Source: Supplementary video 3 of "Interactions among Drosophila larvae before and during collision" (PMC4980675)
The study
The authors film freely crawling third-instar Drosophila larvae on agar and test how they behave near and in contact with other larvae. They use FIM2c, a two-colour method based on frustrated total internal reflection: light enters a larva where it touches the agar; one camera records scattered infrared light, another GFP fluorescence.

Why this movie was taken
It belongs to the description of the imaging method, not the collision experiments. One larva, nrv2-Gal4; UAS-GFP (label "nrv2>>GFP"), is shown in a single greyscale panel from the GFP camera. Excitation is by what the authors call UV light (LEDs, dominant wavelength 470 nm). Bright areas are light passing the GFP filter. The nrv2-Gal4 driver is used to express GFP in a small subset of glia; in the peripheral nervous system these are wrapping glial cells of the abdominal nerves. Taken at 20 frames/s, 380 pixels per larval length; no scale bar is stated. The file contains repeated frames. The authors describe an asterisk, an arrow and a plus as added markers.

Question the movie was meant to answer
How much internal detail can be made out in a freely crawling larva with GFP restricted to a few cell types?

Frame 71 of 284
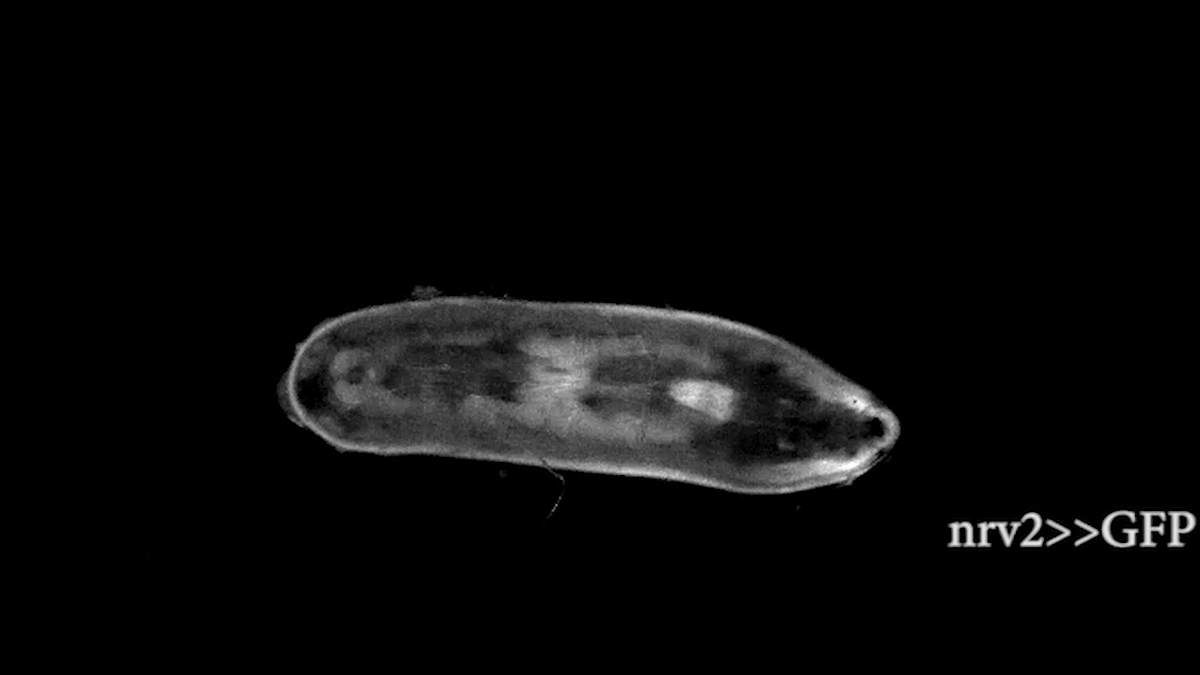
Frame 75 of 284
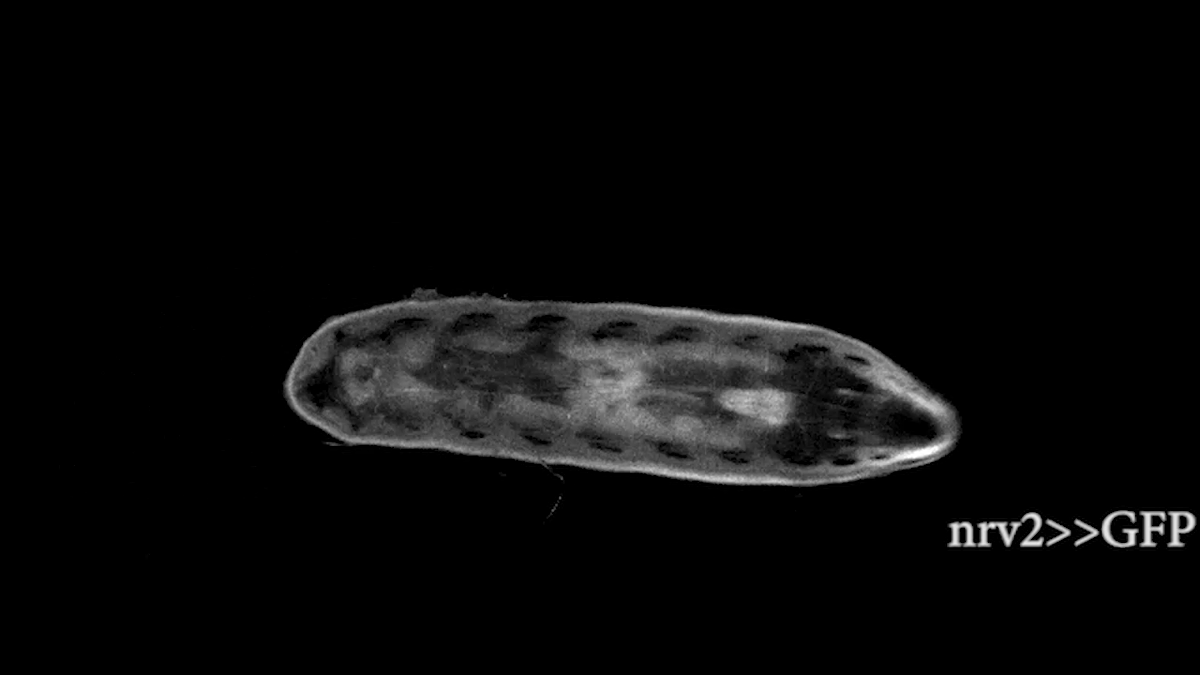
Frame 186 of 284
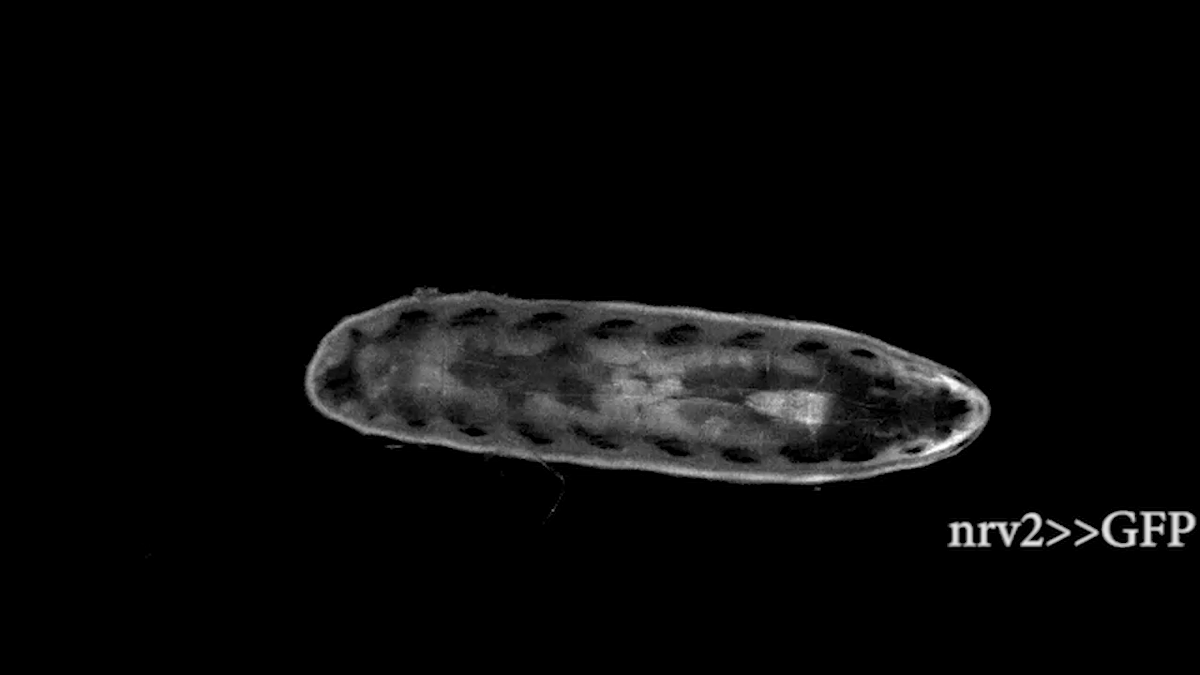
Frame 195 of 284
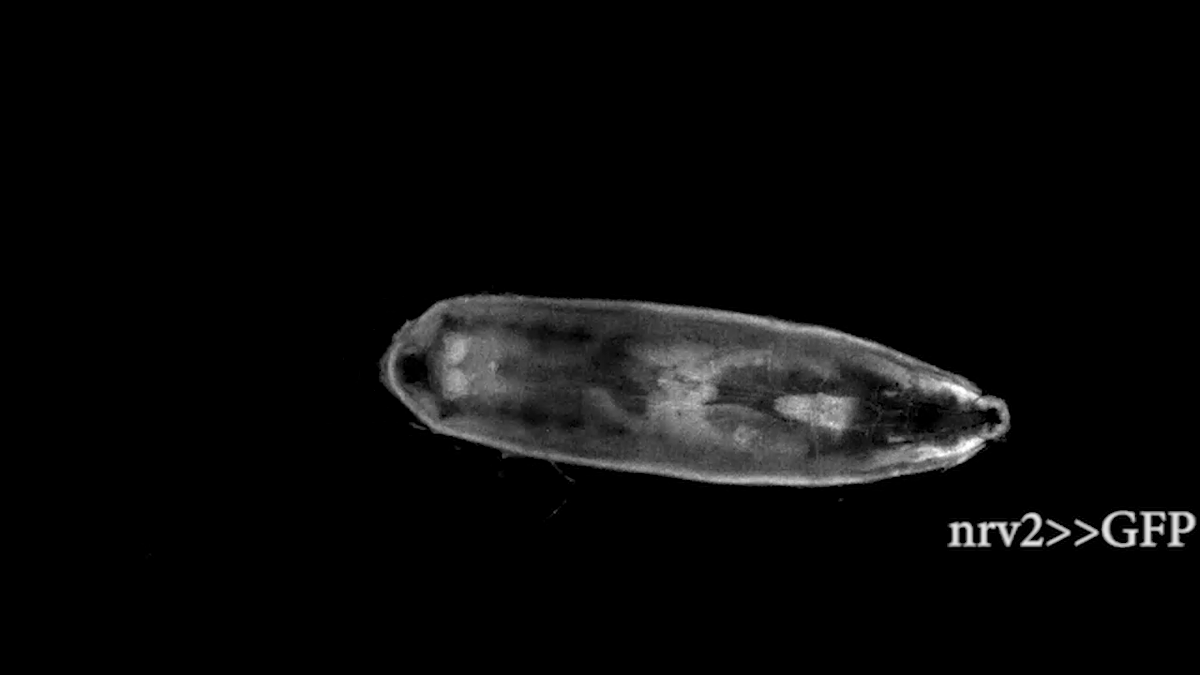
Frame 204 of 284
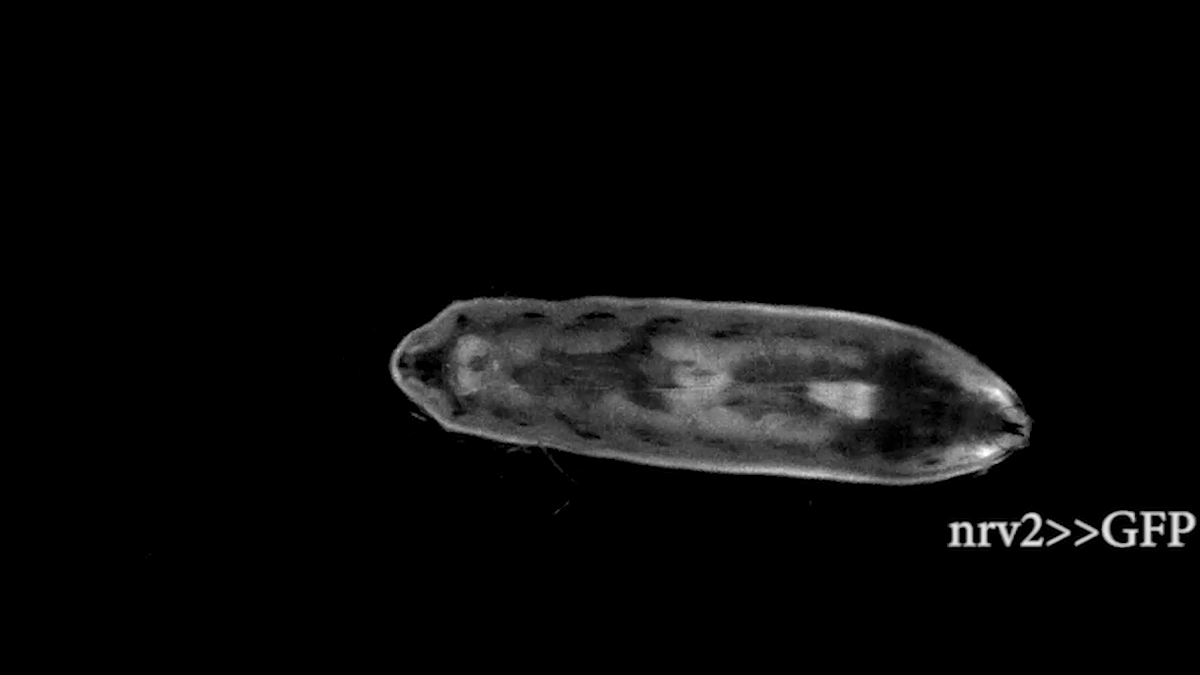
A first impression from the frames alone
The cord and gut slide inside a planted body wall while a peripheral glial cell stays with the wall. Seen: between 75 and 186 the mid-body mass and cord move forward by about 5% of body length (notes), while the flank patches and the authors' arrowed fleck stay nearly fixed. The patches are not firm landmarks because they fade with posture, but here both rows are visible. Inference: the cell sits on a nerve branch held to the body wall, so the nerve between cord and wall must take up a sliding offset at each stride. Wrapping glia would then undergo cyclic stretch or unfolding.

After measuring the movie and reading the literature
Nerve cord slides past glia fixed to skin
In one crawling fly larva the nerve cord and gut slide forward by more than one body segment inside the planted body wall, while a spot the authors call a single glial cell stays put with the wall and moves on only when the wall takes its own step.

What cannot be settled comes first. No GFP-negative larva was filmed in this channel and no nerve can be followed from cord to wall, so whether wrapping glia stretch is untested, and that the fleck is a glial cell rests mainly on the authors' arrow.

What is seen is that a crawling larva does not move as one piece. Part of the body wall stays planted while its contents travel on. Frames 75 to 186 are mostly a frozen image; in the real 0.3 s the cord moved 34 px, about 5% of body length, and patches 0 to 2 px. The reader's numbers are right and understate the slide: between 72 and 189 the cord moves 88 px, about 1.3 segments, past a fleck that holds within one pixel in 12 of 12 frames.

It recurs. Cord slid past planted patches in 3 of 3 stances measured in this larva. The offset resets: streaks and patches re-plant 118 to 120 px ahead, about the cord's own advance. Four wall spots, the arrowed one included, were then found at the predicted sites and held there, 4 of 4. In a second, wild-type larva under infrared the gut slid past the flank in 3 of 3 stances.

The wider claim, that many glia ride the wall, is weaker. The other spots were picked from a lab-frame average. A blind census found only 12 of 114 and 8 of 89 spots static, recovering the arrowed fleck in one window of two, one other known spot in both, and three others in neither. Gut texture and noise swamp this test, but it does not support a general statement. I keep the claim to the arrowed fleck, with a few others probable.

The best explanation is ordinary peristaltic mechanics: viscera and cord piston inside the wall, and a distal nerve cell is carried by the wall. That proximal nerve absorbs the offset follows from geometry; stretch and slack take-up cannot be told apart.

The source paper uses the film to show sensitivity and, in the text, figure and legends looked at, does not describe this motion. The nearest paper is Pandey 2011, which filmed the same driver in wandering larvae and wrote that cord and nerves are rapidly stretched and relaxed. What is left as new is a number, from one larva: the displacement of the cord past a wall-bound spot. Tracking labelled glial nuclei along a resolved nerve would decide the strain question.

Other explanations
1. Dust or camera pattern: against, the arrowed site goes dark and the spots re-plant at +119 px. 1%.
2. Fleck is cuticular, sensory or tracheal. For: wall-fixed; channel also carries light from other tissue; no GFP-negative control. Against: authors' label, paired repeats with oblique processes. 22%; sliding would still hold.
3. Patches are optical contact features, not landmarks. They do vanish in swing, but they and the flecks advance together by 118-120 px. Does not overturn the result.
4. Bright wedge is gut, not cord. For: the plus lies beside it. Against: tapered shape, thin lines from its tip, Figure 2g. 4%.
5. Brightness or focus shifts instead of motion: cord template NCC at least 0.94 from 65 to 205. 1%.
6. Other wall-fixed spots are averaging artefacts: they were chosen from a lab-frame average and the blind census recovers few. Against: 4 of 4 found at the predicted next site. About 25% for spots other than the arrowed one and l-1.

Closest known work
NEAREST: PMC3223219 (Pandey 2011; passages read). Same: Nrv2-GAL4; UAS-GFP wandering third instars filmed over a locomotion cycle; brain, cord and peripheral nerves "rapidly stretched and relaxed", citing Sun 1999 (PNAS; not available). Left as new: a measured displacement of cord past an individual wall-bound labelled spot, about 1.3 segments, resetting each stride. Its figures could not be viewed.
PMC9199175 (passages): piston phase of crawling, segments only in passages found.
PMC6624193 (passages): body-wall neurons imaged in crawling larvae; no cord sliding found.
PMC11265794 (passages): substrate planting; no visceral passage found.
PMC12867482 (one passage): wrapping glia; no mechanics found.
From memory, not opened: Simon 2010 (visceral pistoning in caterpillars), Heckscher 2012.

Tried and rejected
Cord centroid by threshold jumped to the gut; discarded. Patch tracking in swing (65-70, after 197) slipped by segments. First stance-1 patch boxes gave patch shifts of 11-30 px against cord 46; the overlay showed the boxes lay off the patches, and the repeat on the patches gave 0-3 px. Spots near y 399-404 between gut and cord moved 12-15 px with the cord at 15 but may be gut or nerve, so no strain gradient is claimed. IR stance average showed no clear flecks, a weak control: other wavelength, lower resolution. Blind census went largely against a general claim about many glia; reported above.

